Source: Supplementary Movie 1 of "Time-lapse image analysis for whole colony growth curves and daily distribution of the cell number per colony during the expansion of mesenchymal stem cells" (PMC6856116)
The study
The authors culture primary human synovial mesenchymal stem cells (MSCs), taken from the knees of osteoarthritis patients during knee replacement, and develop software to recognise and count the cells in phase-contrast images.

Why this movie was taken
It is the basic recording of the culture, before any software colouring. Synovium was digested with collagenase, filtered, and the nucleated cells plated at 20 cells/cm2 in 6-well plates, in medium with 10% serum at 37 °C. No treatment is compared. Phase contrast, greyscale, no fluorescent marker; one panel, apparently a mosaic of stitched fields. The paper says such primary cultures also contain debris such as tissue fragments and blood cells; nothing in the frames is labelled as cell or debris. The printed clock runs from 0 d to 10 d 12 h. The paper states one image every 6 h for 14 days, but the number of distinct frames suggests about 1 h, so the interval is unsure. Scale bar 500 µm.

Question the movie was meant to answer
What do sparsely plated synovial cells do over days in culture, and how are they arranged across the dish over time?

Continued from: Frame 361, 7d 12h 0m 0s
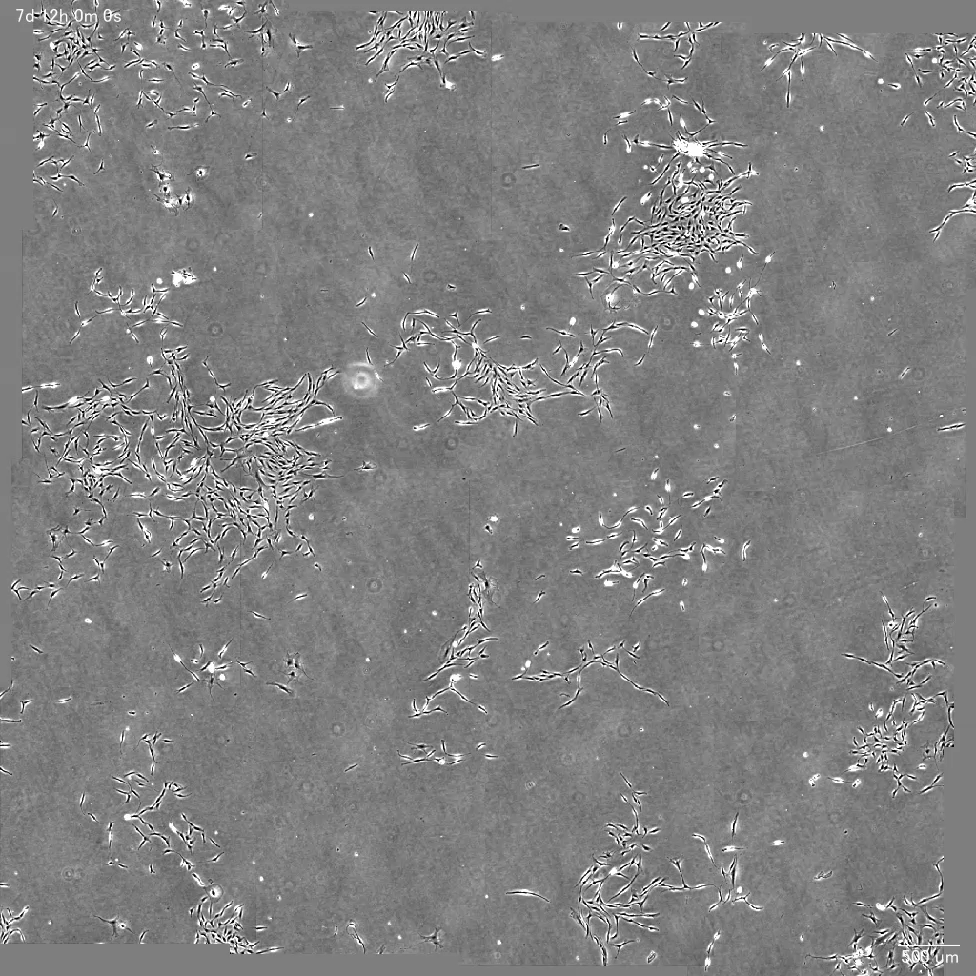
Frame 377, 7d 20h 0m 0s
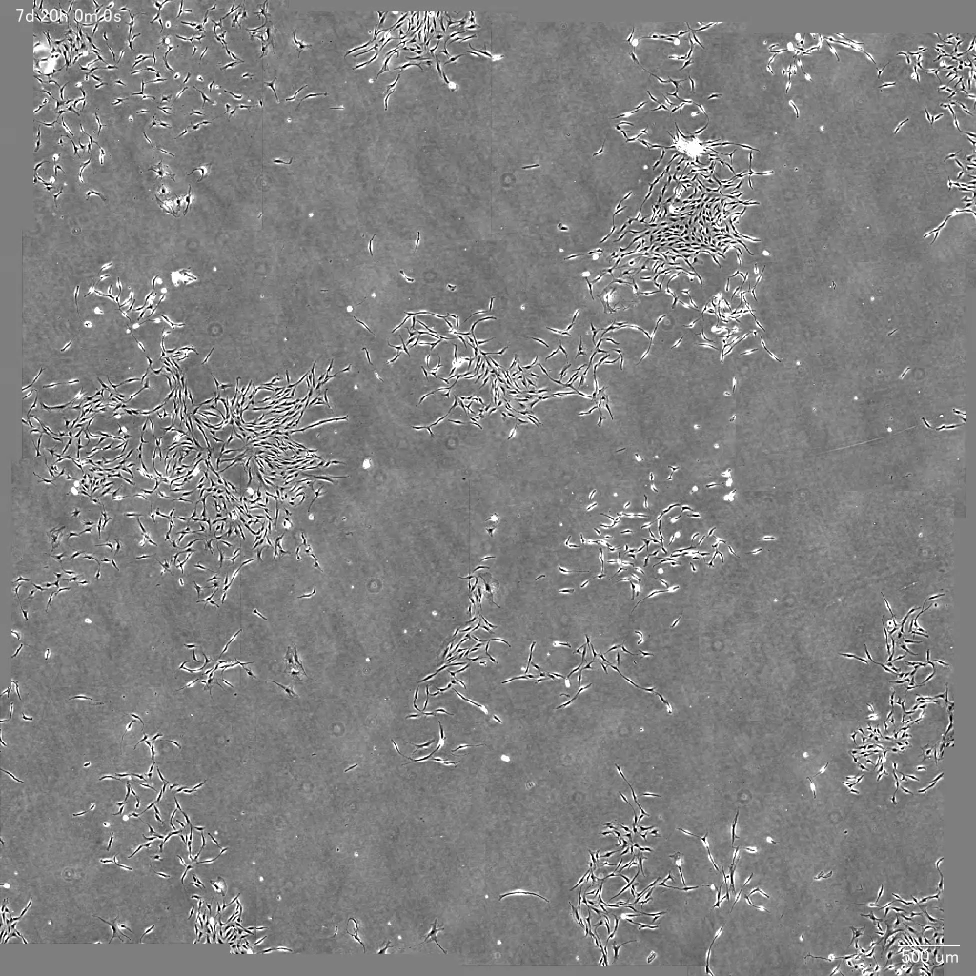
The clones finish one round of division while others start the next, and growth is joining colonies. The rosette's bright cells re-spread as a larger group of spindles, and its upper edge now merges with the dense patch. The loose clone right of centre stays bright for longer, until about 7d 18h 30m, then largely re-spreads with more spindles, consistent with staggered mitoses. The small cluster below the left colony changes from compact bodies to a branching group by about 7d 16h.

The cells above the left colony begin to round up again around 7d 18h-19h, some 17-18 h after their last episode began near 7d 1h. That is close to the 18-19 h of the rosette and the loose clone, so these clones share a similar cycle length although they are out of phase.

Most bright bodies at the junction below the largest fragment have given way to spindles, favouring division over shedding, though loose bodies could have drifted off. The left colony shows only scattered rounding, as expected once cycles desynchronise, while its edge spindles point outward and its interior thickens.

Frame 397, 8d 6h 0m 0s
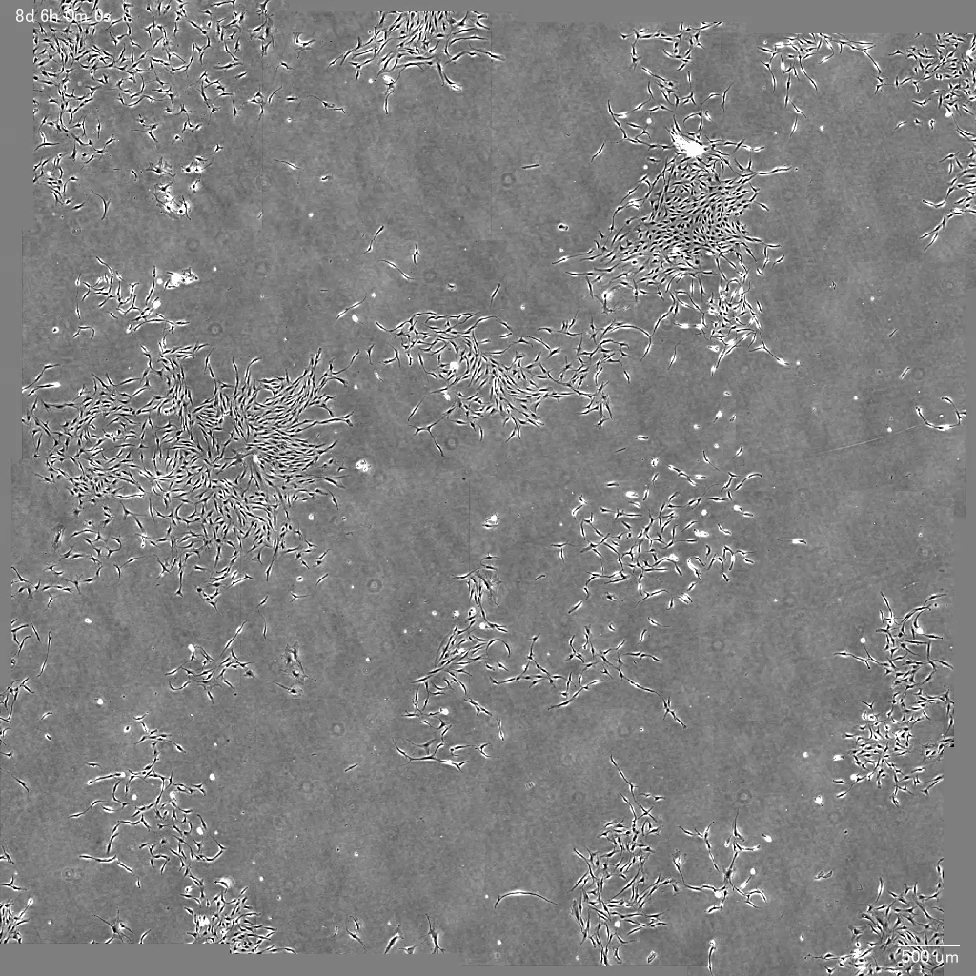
The clones are filling open plastic by pairing division with dispersal. In the loose clone right of centre, the re-spread daughters crawl apart and the group widens up and to the right. Spindles now occupy ground near its upper edge where compact bright bodies sat, so at least some of those bodies were probably living cells. Several cells already round up again about 12 h after the last collective episode, so its shared timing is probably blurring too. The rosette likewise shows scattered rounding rather than a clean wave.

The cells above the left colony stay bright until about 8d 1h, then mostly re-spread as spindles, completing their latest episode.

The arc-shaped group gains spindles without a collective rounding, its right side approaches the rosette, and its left edge nears the left colony. That colony's interior packs tighter with little visible rounding, so crowding may be slowing division there, though unsynchronised mitoses are easily missed.

A solitary cell at that colony's right edge shows how unequal founders can be. Spread since about 5 d without multiplying, it rounded up near 7d 18h 30m and has become two bodies by about 7d 23h, probably its first division. The two stay pressed together and turn compact again by 8d 6h.

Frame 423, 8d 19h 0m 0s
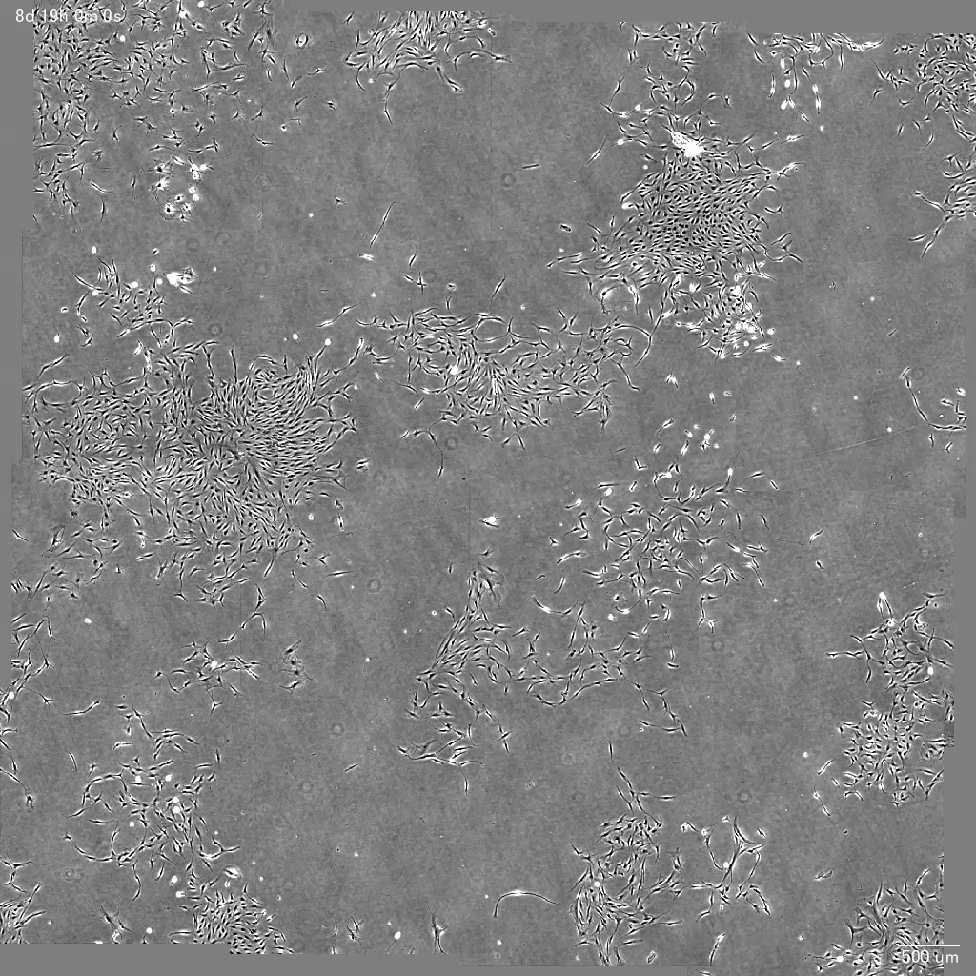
The clones continue to divide, but mitosis now spreads over many hours, and dispersal is closing the gaps between them. Growth is also slackening: detected cell bodies across the dish rise only about 13% in these 13 h, where a doubling time of about a day would give over 40%, although overlap in crowded colonies hides some.

In the loose clone right of centre, the bright cells mostly re-spread by about 8d 12h 30m, adding spindles to its interior. A separate batch at its upper edge then turns compact and grows from a few bodies to roughly a dozen by 8d 19h, probably by division plus outward crawling. Its lower edge now nearly meets the branching group below.

The rosette holds many bright cells from about 8d 8h, and they are still numerous at 8d 19h. This spell is longer than its last one and begins about 25 h after it, consistent with staggered, perhaps lengthening, cycles.

The arc-shaped group now almost bridges the left colony and the rosette. Inside the left colony, spindles bend into curved streams, probably because crowded, elongated cells align with their neighbours.

At that colony's right edge, the divided solitary cell opens into two short spindles from about 8d 8h, confirming that it is alive but slow to multiply.

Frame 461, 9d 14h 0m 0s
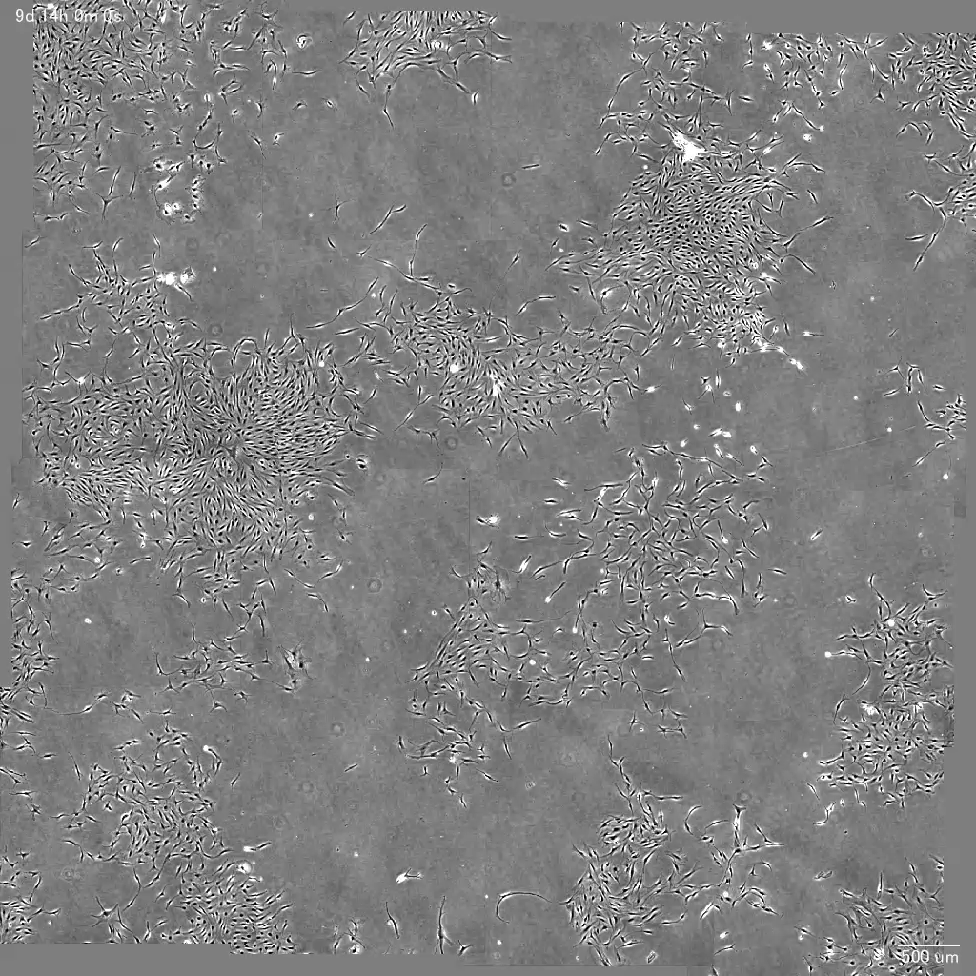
The clones are fusing into a continuous network, as division adds cells and crawling carries them into the gaps. The arc-shaped group now bridges the left colony and the rosette, and the loose clone right of centre has closed its gap with the branching group below. Its upper edge leads by cycling: bright compact cells re-spread as spindles while others still round up ahead of them, so mitosis there is staggered. Below the left colony, rounded cells re-spread and their thickening group joins the cluster at the bottom.

Growth is slowing across the dish. The rosette stays bright until about 9d 2h, then largely re-spreads at higher density, but bright compact bodies overall fall from about 50 to 30, and detected cell bodies rise only about 14% in 19 h. The crowded arc gains almost none, so fewer cells are probably entering mitosis.

The left colony's outer edge barely advances, and spindles in its right half fan out from a crowded centre. Crowding probably aligns these cells and may slow their cycling, although counts in packed areas are lower limits.

The pair at that colony's right edge still numbers two, fitting a slow-cycling founder. Wide areas of open plastic remain, so the culture is patchy rather than confluent.

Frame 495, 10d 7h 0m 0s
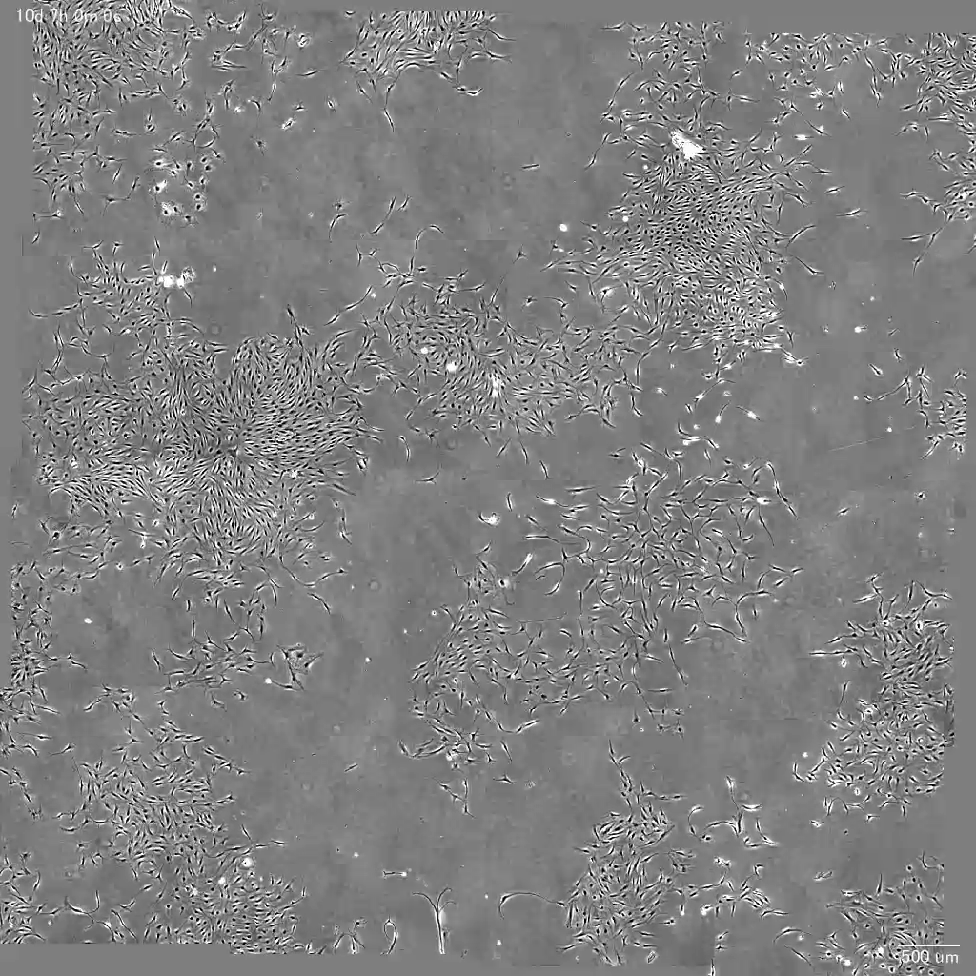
The clones have nearly stopped expanding in number. Over 17 h detected cell bodies rise by only a few per cent, against a doubling in about a day earlier, and bright rounded cells become scarce, so few cells are dividing. The loose clone right of centre still adds spindles at its edge and pushes its right side out by roughly 200 µm, without obviously doubling; crawling now does more of the spreading than division. Scattered cells along its upper edge turn bright and compact, then fewer remain as spindles and curved cells appear there. That fits staggered division and re-spreading, though some cells may have detached.

In the branching group at the lower right, the star-like figure comes apart between about 10d 3h and 10d 6h as the spindles joining its arms retract, again showing that end-to-end contacts are temporary. A cell at that junction has been bright and granular since about 10d and does not re-spread, so it may be dying rather than dividing. Its denser neighbour to the upper right closes internal gaps.

The left colony's radial fan persists while its edge advances only slightly. Its cell count is flat and almost no cells round up there, which supports slower cycling under crowding, although medium ageing could act as well. The largest bright masses still give no clear increase in cells, and open plastic persists between colonies.

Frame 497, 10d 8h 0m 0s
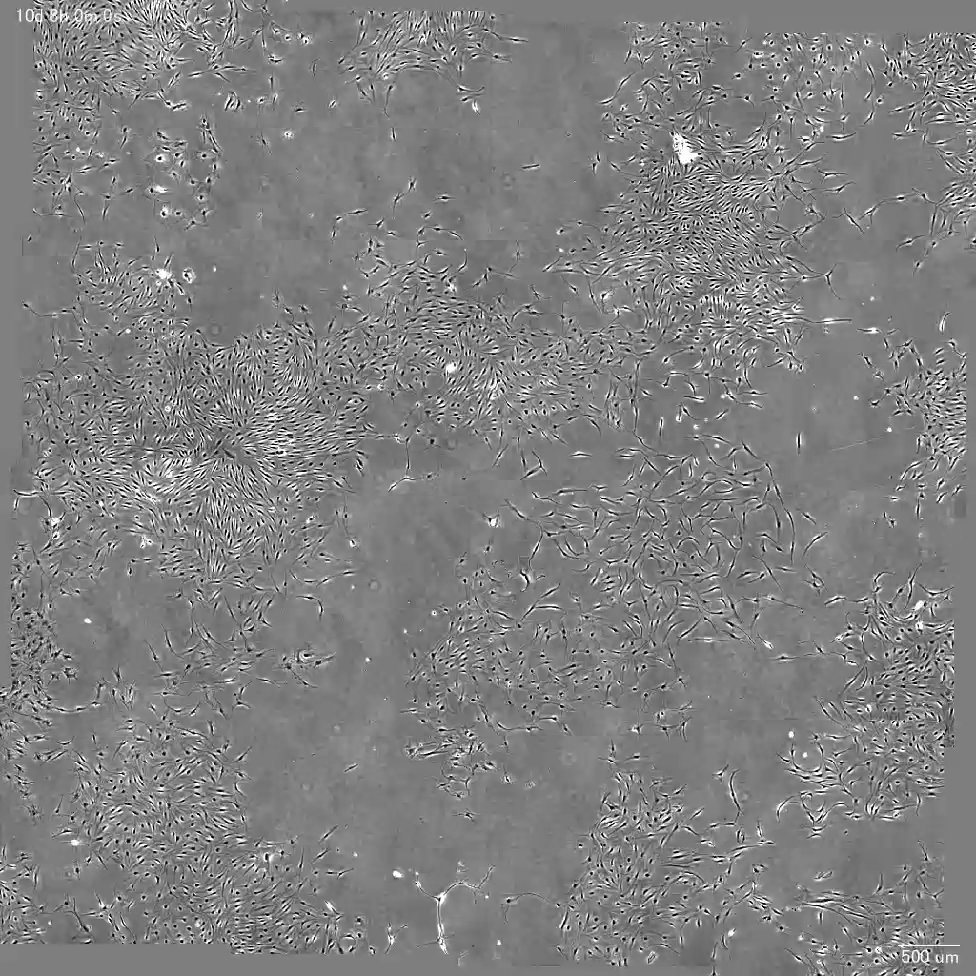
The clones have almost certainly grown through an unrecorded gap of about a day or more. Nearly every cell changes position or shape between 10d 7h and 10d 7h 30m, whereas the next half hour brings only slight shifts, the normal pace of crawling. The arrangement changes about as much as it did over the preceding 25-35 h of continuous filming. Fixed marks stay in place, so this is the same dish. A pause for a medium change is a plausible cause and would also explain the loss of loose bright bodies, but it is not shown.

Growth through the gap is uneven. The colony at the right edge, whose visible part had levelled off, holds about two and a half times as many cells, suggesting more than one round of division, though cells may also have crawled in from outside the field. Most bright cells above the loose clone have given way to spindles that narrow its gap with the cells above, and that clone nearly reaches the right-hand group. The dish as a whole gains only about 5-10%, and the left colony keeps its count and its radial fan, so crowded cells stay aligned and apparently slow to divide.

Clock time therefore understates culture age, so intervals are secure only where recording was continuous.

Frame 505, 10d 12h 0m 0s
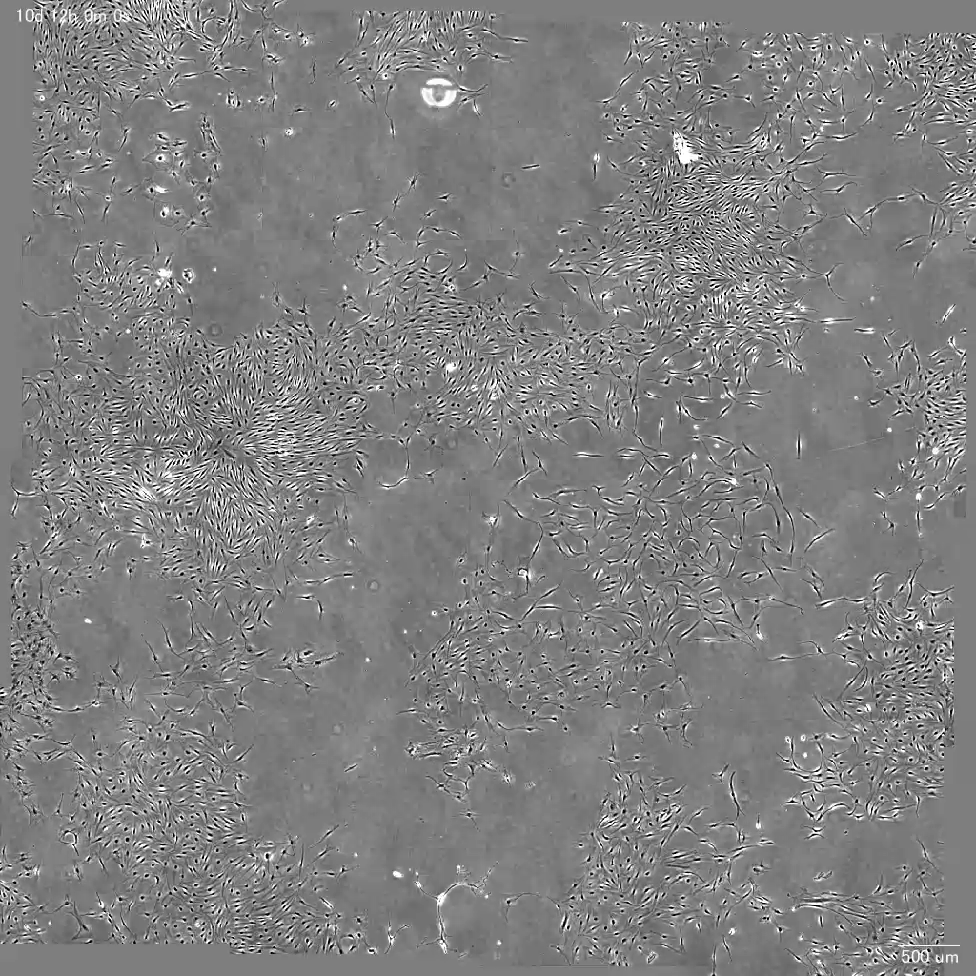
The culture ends with cells crawling, reorienting and dividing one by one, with no shared wave of rounding. Spindles at the edge of the loose clone right of centre shift by tens of micrometres, narrowing its gaps with the arc-shaped group above and the right-hand group. Four hours is too short to measure growth.

Two neighbouring cells between the left colony and the arc-shaped group give the clearest evidence of mitosis. Both are spread at 10d 9h and round and bright at 10d 9h 30m; the left one is a doublet by 10d 10h 30m and two diverging spindles by about 10d 11h 30m. The right one follows about an hour later and is re-spreading as two at the end. Division therefore continues in spindles that touch neighbours. Above the right-hand group, a bright round body also splits in two by 10d 11h, probably another division, though its daughters have not yet spread.

The left colony's radial fan barely changes, as expected if packed, elongated cells hold one another in alignment.

Founder clones have thus become a patchy, partly fused network of locally aligned cells, still short of confluence.

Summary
Stromal cells released from synovium settle, attach, spread into spindles, divide and crawl apart, so single founders become clones and then a network. At 0 d all is compact and refractile, and by 1d 8h no cell has clearly spread. By 2d 16h a few isolated bodies have become spindles, two probably already divided, while many loose bodies, probably blood cells or debris, have gone. Near 3d 18h cells also crawl out from the largest tissue fragment. From about 4 d, founders form small clones. Cells round up, re-spread as more spindles and disperse; the culture as a whole doubles in about a day between 5 and 7.5 d, and the fastest clones cycle about every 18 h. Several clones round up in waves, each on its own schedule, and these blur from about 7d 12h. As clones crowd, spindles align into streams and a radial fan, and neighbours merge, the arc-shaped group bridging the left colony and the rosette by 9d 14h. Growth slackens from about 8d 6h and nearly stops by 10d 7h. An unrecorded gap of about a day or more then follows, and single mitoses still occur afterwards. At 10d 12h the network is patchy, with open plastic.

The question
Partly answered. The movie shows clearly what the adherent cells do: spread, divide, disperse, crowd and merge. Their arrangement goes from scattered bodies (0 d) to isolated groups (5d 8h), discrete colonies of differing form (7d 12h), nearly touching colonies (8d 19h) and a partly fused, locally aligned network (10d 12h). The authors' coloured version of this recording, made by their software, numbers about 50 colonies. It marks the loose clone as one, but splits the left colony, the arc-shaped group and the patch below the fragment into several interleaved lines, so visible colonies are often not single clones. About 50 founders in roughly 0.6 cm² exceeds the dozen that 20 cells/cm² predicts, so true seeding was probably higher. Nothing labels which founders are MSCs. The stated 14 days and the 10.5-day clock also disagree; a gap accounts for some of this, but absolute cycle times stay uncertain if the clock itself runs short.

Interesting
First, cells within several clones round up together, about 18-20 h apart, while other clones are out of phase. Sisters probably inherit similar cycle timing, which then drifts; in other mammalian cells cycle lengths are correlated between sisters and cousins (PMC7018508), and in bone-marrow MSC colonies one sister often lags (PMC6447157). Confidence is moderate, because brightness is not proof of mitosis. A FUCCI reporter with lineage tracking would test it.

Second, founders differ strongly: the patch below the largest fragment packs densely, the loose clone stays open, and one cell at the left colony's edge divides only once before the gap. The differences are clear, but their cause is a guess: founder-specific adhesion, motility, cell type or local crowding. Isolating clones, replating them at equal density and comparing motility, cadherins and differentiation would separate inherited traits from local conditions.

Third, the left colony's spindles fan out from a crowded centre, and this persists from 9d 14h to 10d 12h, across the gap, while its cell count levels off and rounded cells become rare. It may be an alignment defect; fibroblasts guided into such radial or circular defects become denser at the centre, possibly through shape-dependent division (PMC10372565). The pattern is well supported and slower growth is likely, but crowding as its cause is not shown; spent medium is an alternative. EdU labelling, nuclear tracking and actin imaging, with and without fresh medium, would map division and alignment together.

